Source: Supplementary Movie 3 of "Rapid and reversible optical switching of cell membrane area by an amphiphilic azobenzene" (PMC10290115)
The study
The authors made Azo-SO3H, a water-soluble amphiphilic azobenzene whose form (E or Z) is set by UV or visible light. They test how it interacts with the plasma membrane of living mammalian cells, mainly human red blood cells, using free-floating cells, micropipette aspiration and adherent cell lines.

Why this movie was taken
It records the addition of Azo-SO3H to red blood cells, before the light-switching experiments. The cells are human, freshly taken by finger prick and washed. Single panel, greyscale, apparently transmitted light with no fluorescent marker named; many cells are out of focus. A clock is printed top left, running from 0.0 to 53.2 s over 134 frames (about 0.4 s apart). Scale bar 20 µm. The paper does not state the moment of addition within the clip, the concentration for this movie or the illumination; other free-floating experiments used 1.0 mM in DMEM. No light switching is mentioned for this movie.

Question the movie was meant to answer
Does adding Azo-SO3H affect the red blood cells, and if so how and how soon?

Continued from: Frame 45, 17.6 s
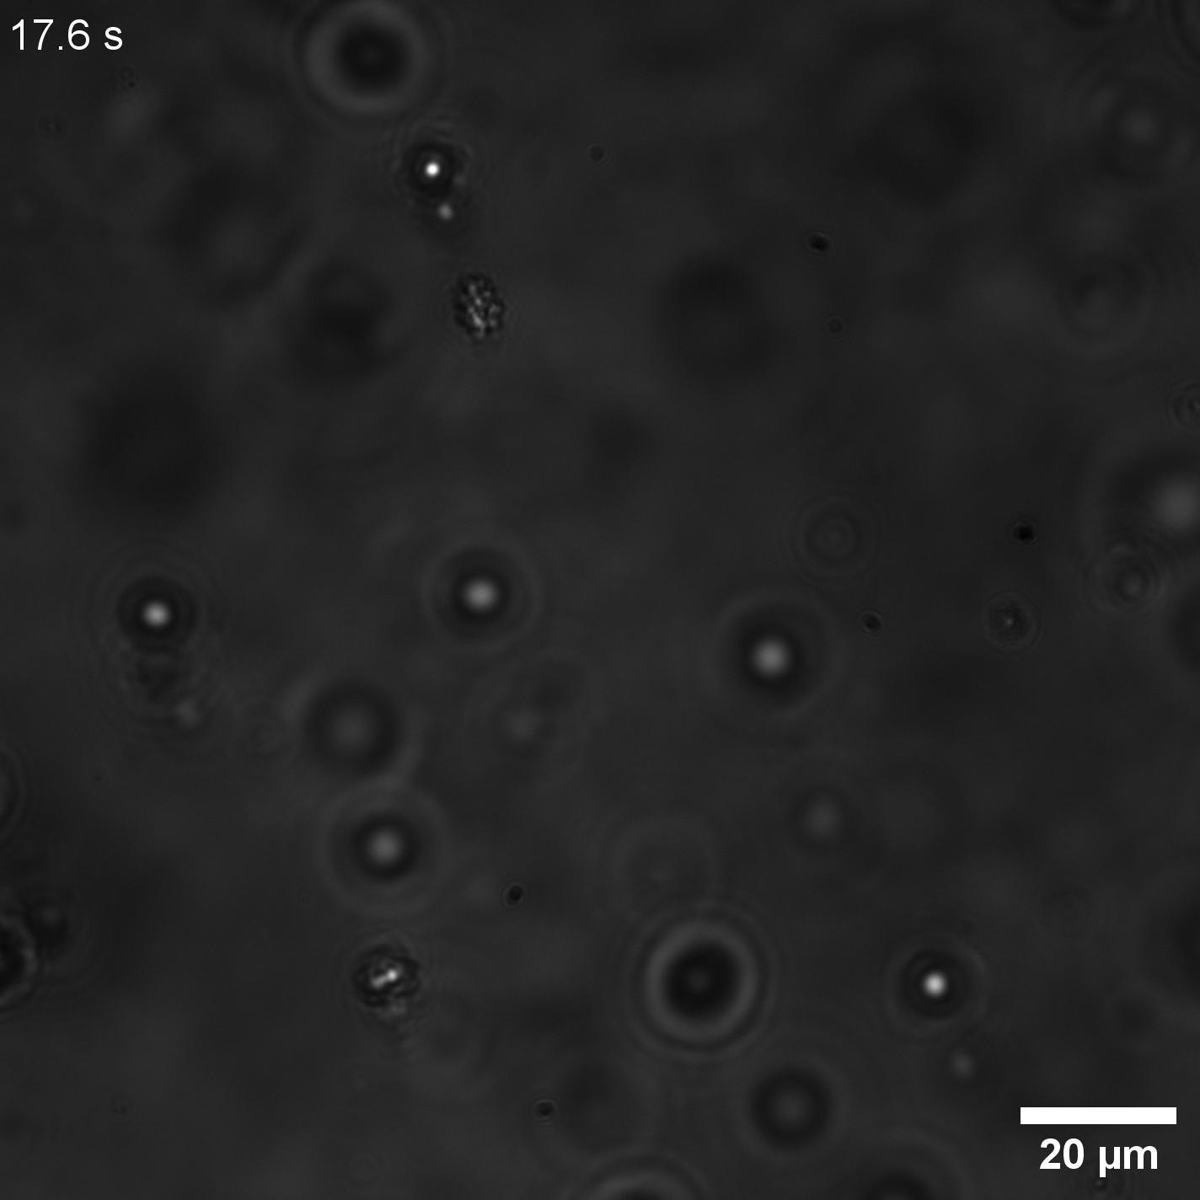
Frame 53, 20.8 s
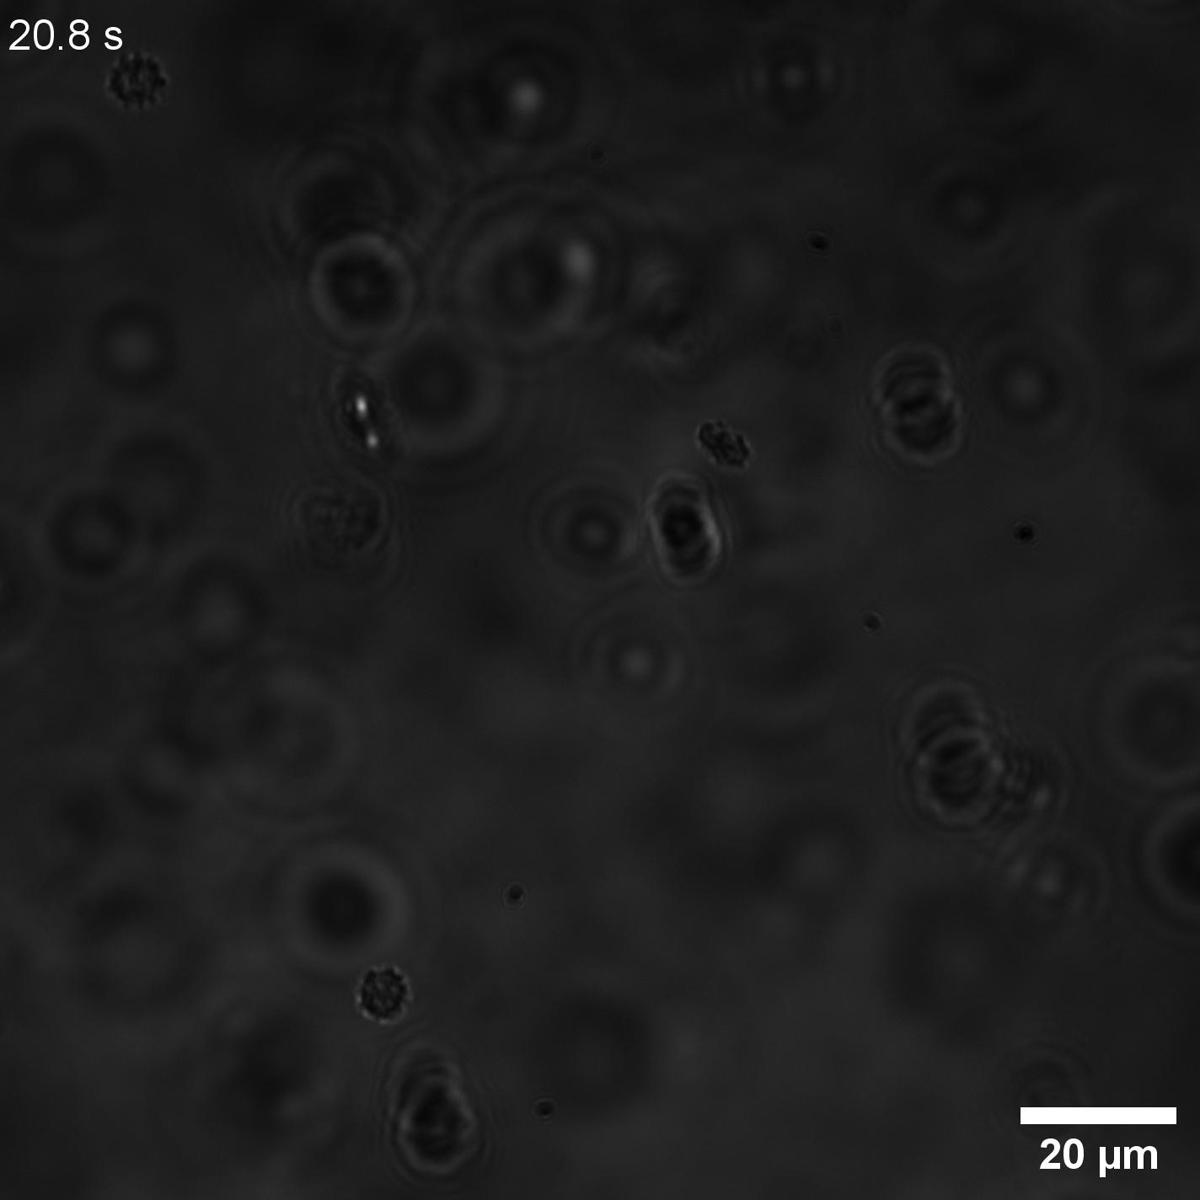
The red cells that come into focus are compact, evenly spiculated bodies, as expected if Azo-SO3H loads the outer leaflet. They drift slowly until 19.6 s, then a new surge, at roughly 90 µm/s, carries them along as a group, so the earlier calm was only a lull. A movement of the dish would look much the same, because the fixed specks probably lie in the optics.

The arrangement of the cells survives this move, so individuals can be matched. A compact cell with a bright central spot at 19.6 s becomes a bumpy, spiculated cell about 6–7 µm across at 20.4 s, while its spiculated neighbour becomes a ringed, doubled outline. Changed depth or tumbling explains this swap better than sudden crenation beside a cell losing its spicules. Some spot-centred and ringed cells are therefore probably crenated cells out of focus, which weakens my alternative that they were defocused discs.

By 20.8 s three well-focused cells are spiculated, smaller across than the original discs, and no smooth disc is in clear focus. Their dense, persistent bodies argue against general lysis. Osmotic stress from the added solution remains another possible cause.

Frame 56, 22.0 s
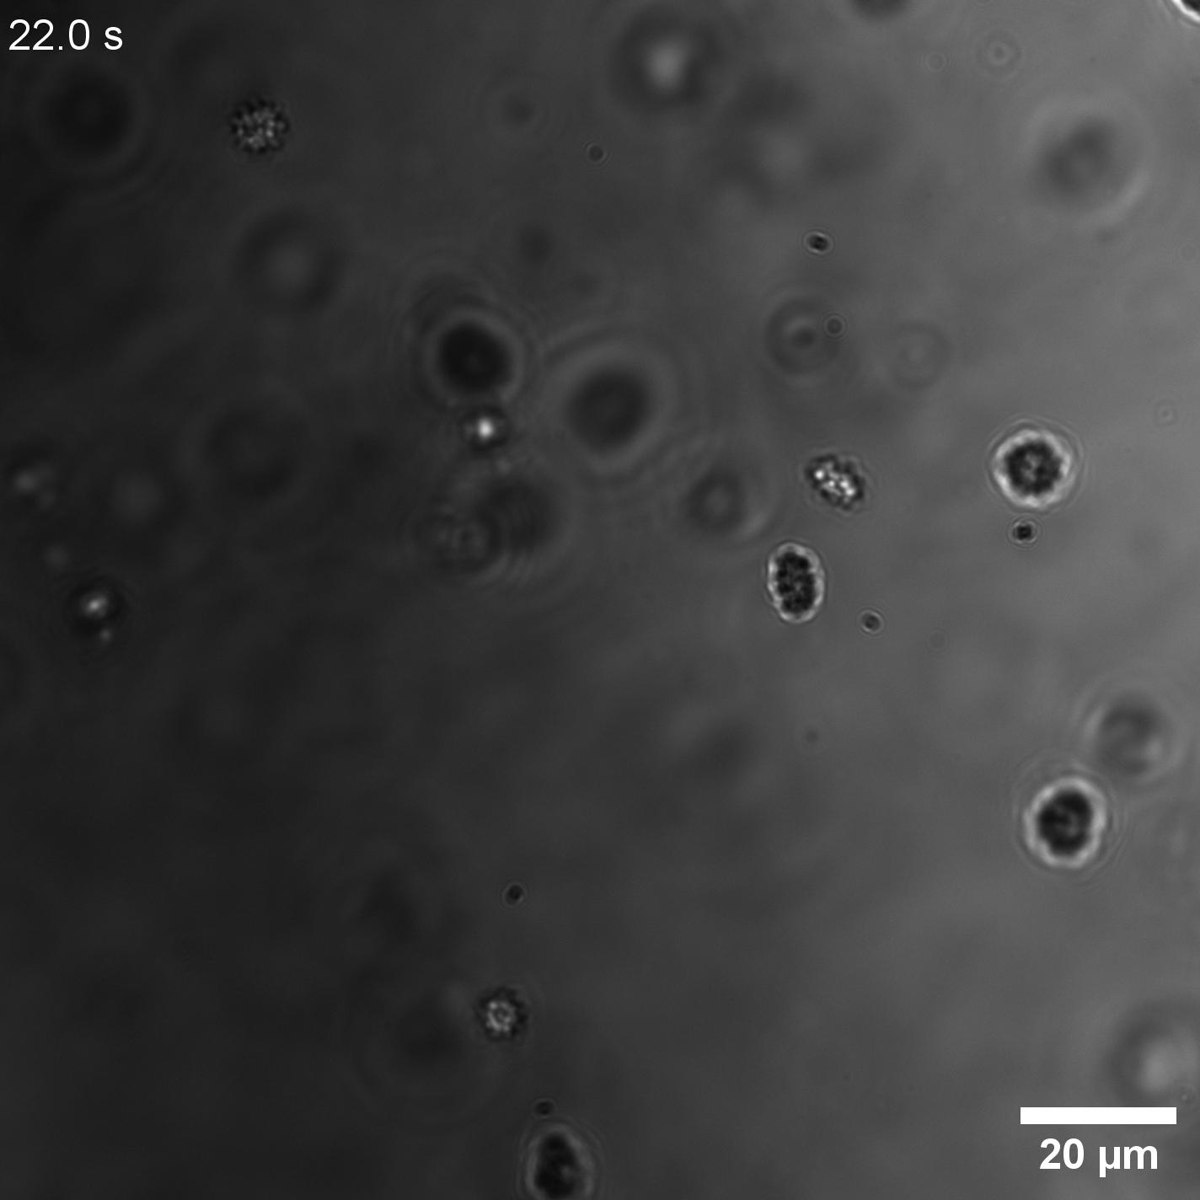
The surge has died, and the red cells are already echinocytes, with spicules all around their surface. The group travels about 19 µm in the first 0.4 s, then slows sharply and drifts partly back, keeping its arrangement so individuals can be followed. Three cells that were ringed, doubled outlines at 20.8 s now show bumpy bodies or scalloped rims, confirming that those rings hid crenated cells out of focus. Meanwhile, already focused spiculated cells gain bright dots or centres, so the cells probably all shifted relative to the focal plane together; this is not new membrane change.

No conversion from disc to echinocyte is visible here, and some cells are oval, one about 7 by 10 µm, perhaps tilted crenated discs at an earlier stage. Widespread crenation fits outer-leaflet loading by Azo-SO3H, though osmotic stress remains possible. The persistent, dense bodies show no general lysis, and the new shadow suggests continued liquid handling.

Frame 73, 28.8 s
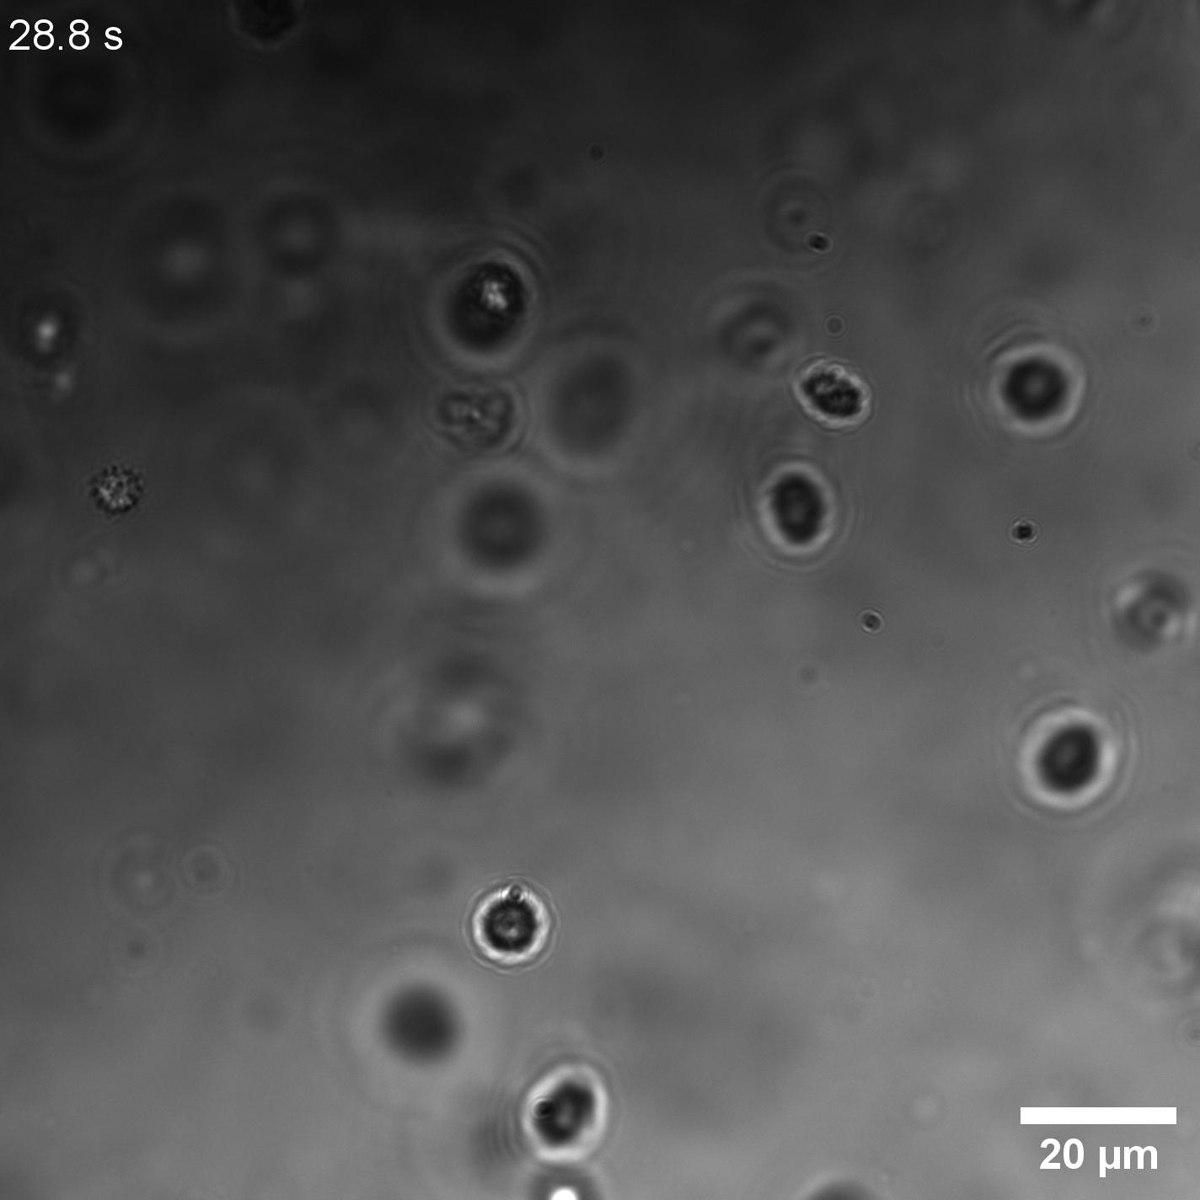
The red cells are holding their crenated shape: the same individuals pass through focus twice, about 6 s apart, and are spiculated both times. The oval cell still measures about 7 by 10 µm. Cells that were dark blurs at 22.0 s show rounded bumps all over at 24.4 s, then blur again, while cells that were spots sharpen into spiculated bodies. Crenation is therefore present at several depths, as expected if Azo-SO3H loads the outer leaflet of most cells, though osmotic stress remains possible.

The spot, spicule and dark-rim appearances reverse together, so they report depth, not shape. Refocusing of the microscope could explain this as well as vertical flow, because the specks that stay sharp throughout probably lie in the optics.

Sideways drift is only about 10 µm. One pale, textured body could be a leaky cell or simply defocused; dense bodies elsewhere show no general lysis or progression.

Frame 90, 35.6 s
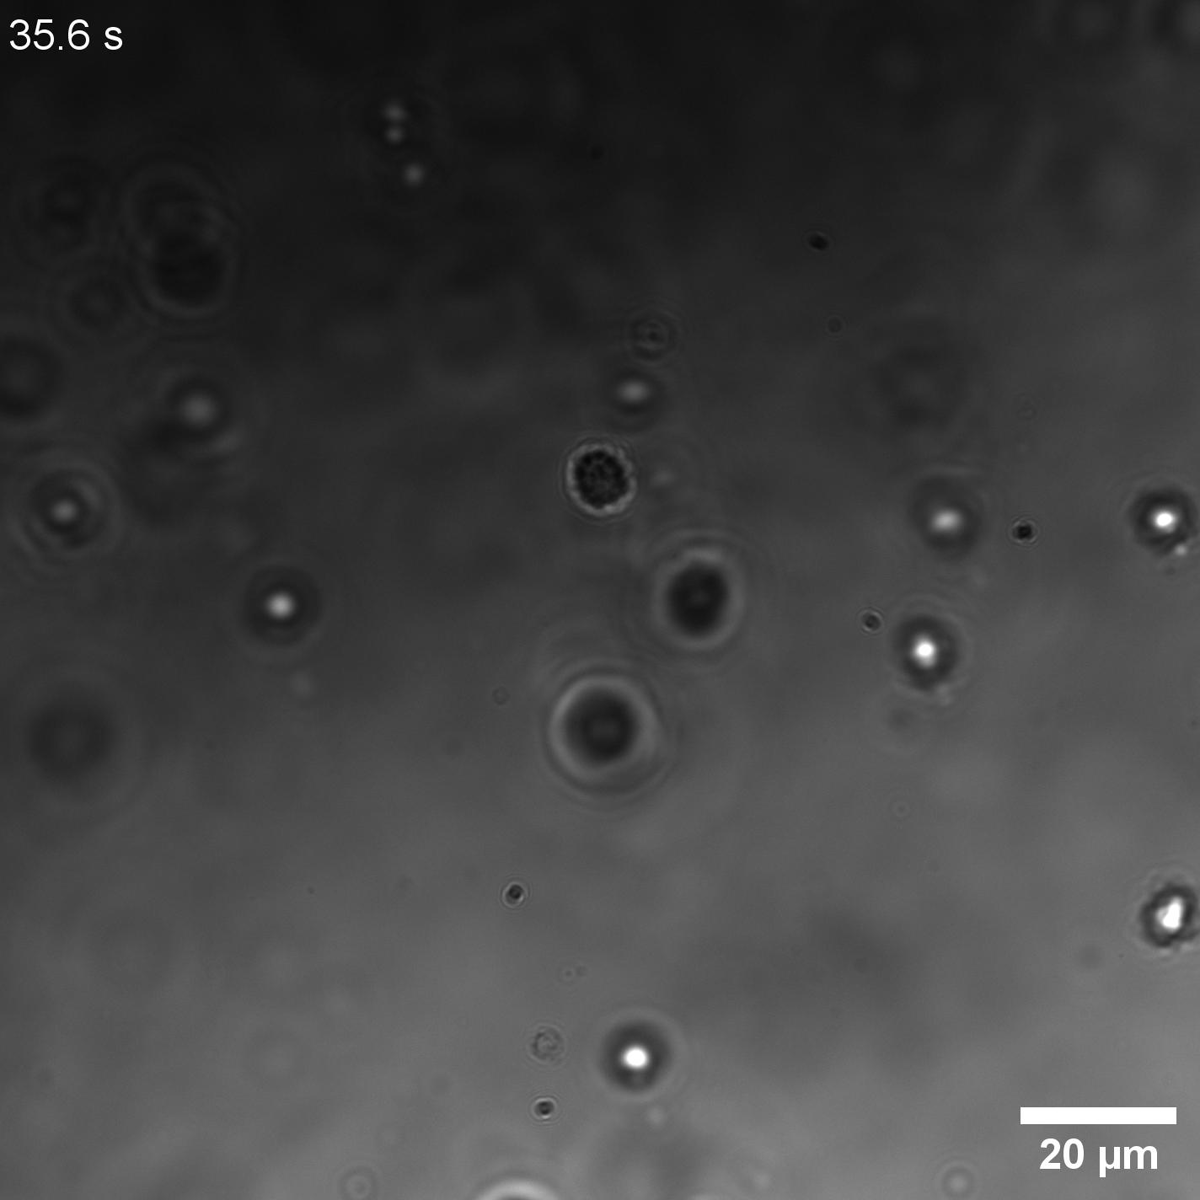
The red cells remain echinocytes about 30 s after the main flow pulse, and matching individuals extends this to cells whose surface was unreadable before. One blurred body that had been overlapping another cell separates from it and comes into focus as a dark, evenly spiculated cell about 7–8 µm across, which stays spiculated to 35.6 s. Other cells pass from dark-rimmed, through spiculated at 32.0 s, to bright-spotted by 33.2 s. This is a depth change shared by most cells, not sudden rounding; its reversal argues against simple sinking.

The pale, textured body I called possibly leaky turned darker and crisper at 30.0 s, then pale again, so defocus now seems likelier. A pale granular body about 4 µm wide, drifting with the cells, could be a platelet, fragment or small ghost.

Drift carries cells about 24 µm by 31.2 s, stalls, then turns sideways. Lasting crenation still fits outer-leaflet loading by Azo-SO3H, with osmotic stress not excluded; dense bodies argue against general lysis.

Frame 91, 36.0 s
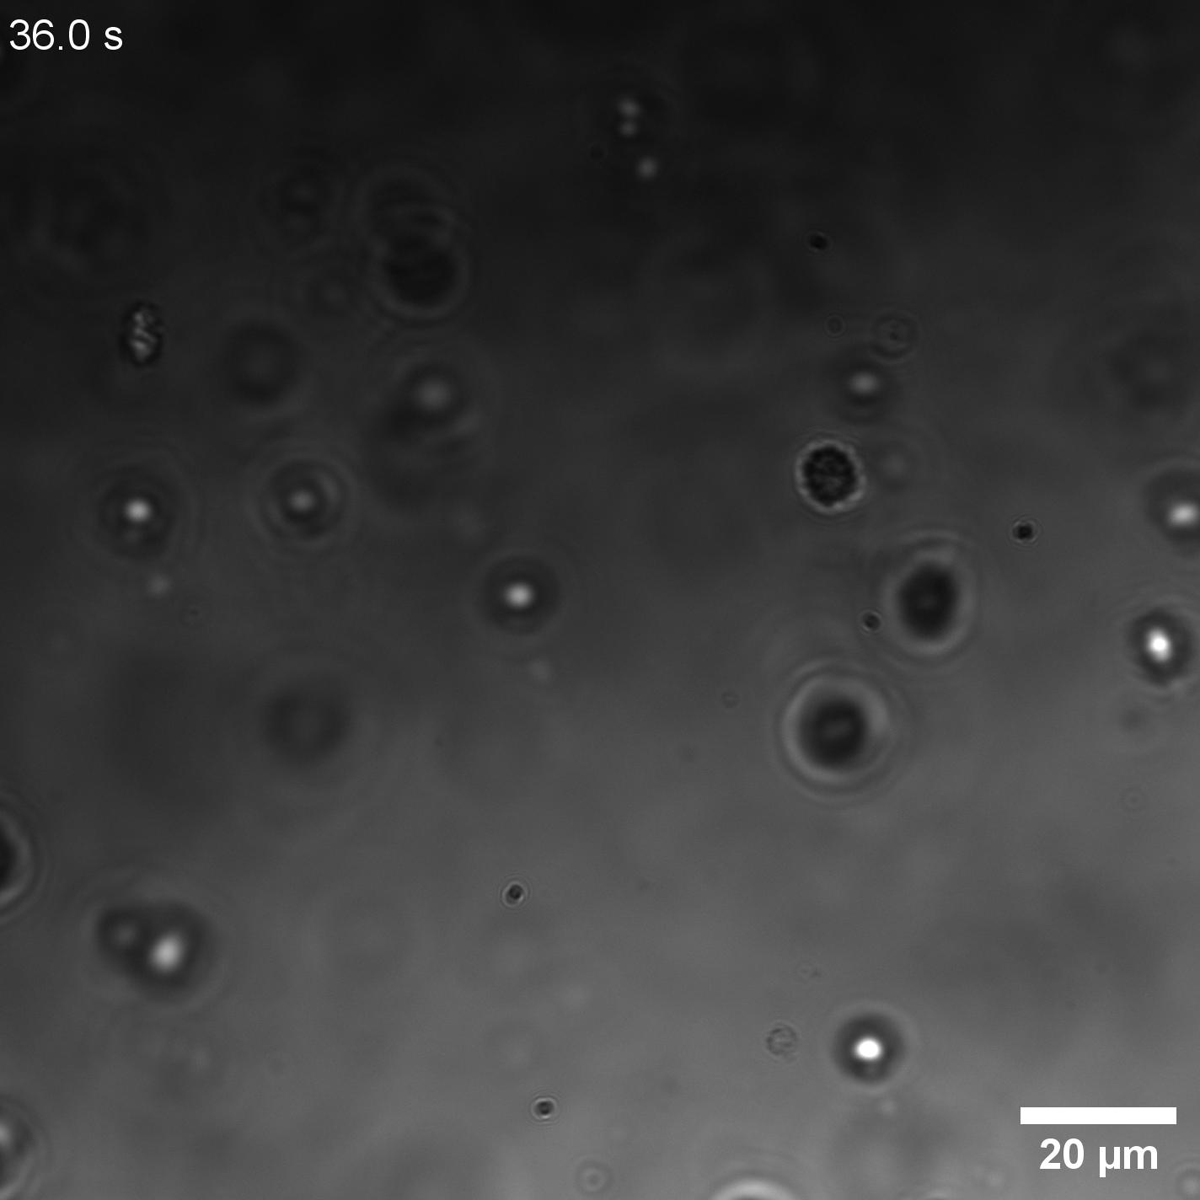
The red cells are displaced together without changing shape, so this is transport, not a further membrane response. Cells that can be matched move about 30 µm in 0.4 s. The sharp echinocyte keeps its size and even spicules, and the dark blurred and bright-spotted cells keep their appearance, so depth hardly changes. The pale granular bodies travel with them.

Cells at clearly different depths move almost equally, within a few per cent, which is unlike the sheared flow expected close to glass. The cells are either in fluid well away from a wall or the dish itself was moved, as was also possible in the 20.8 s surge.

The newly arrived cells include a lumpy, narrow body about 5 by 8 µm, probably a tilted crenated cell. Crenation therefore extends beyond the tracked group, consistent with Azo-SO3H in the outer leaflet; osmotic stress is still possible.

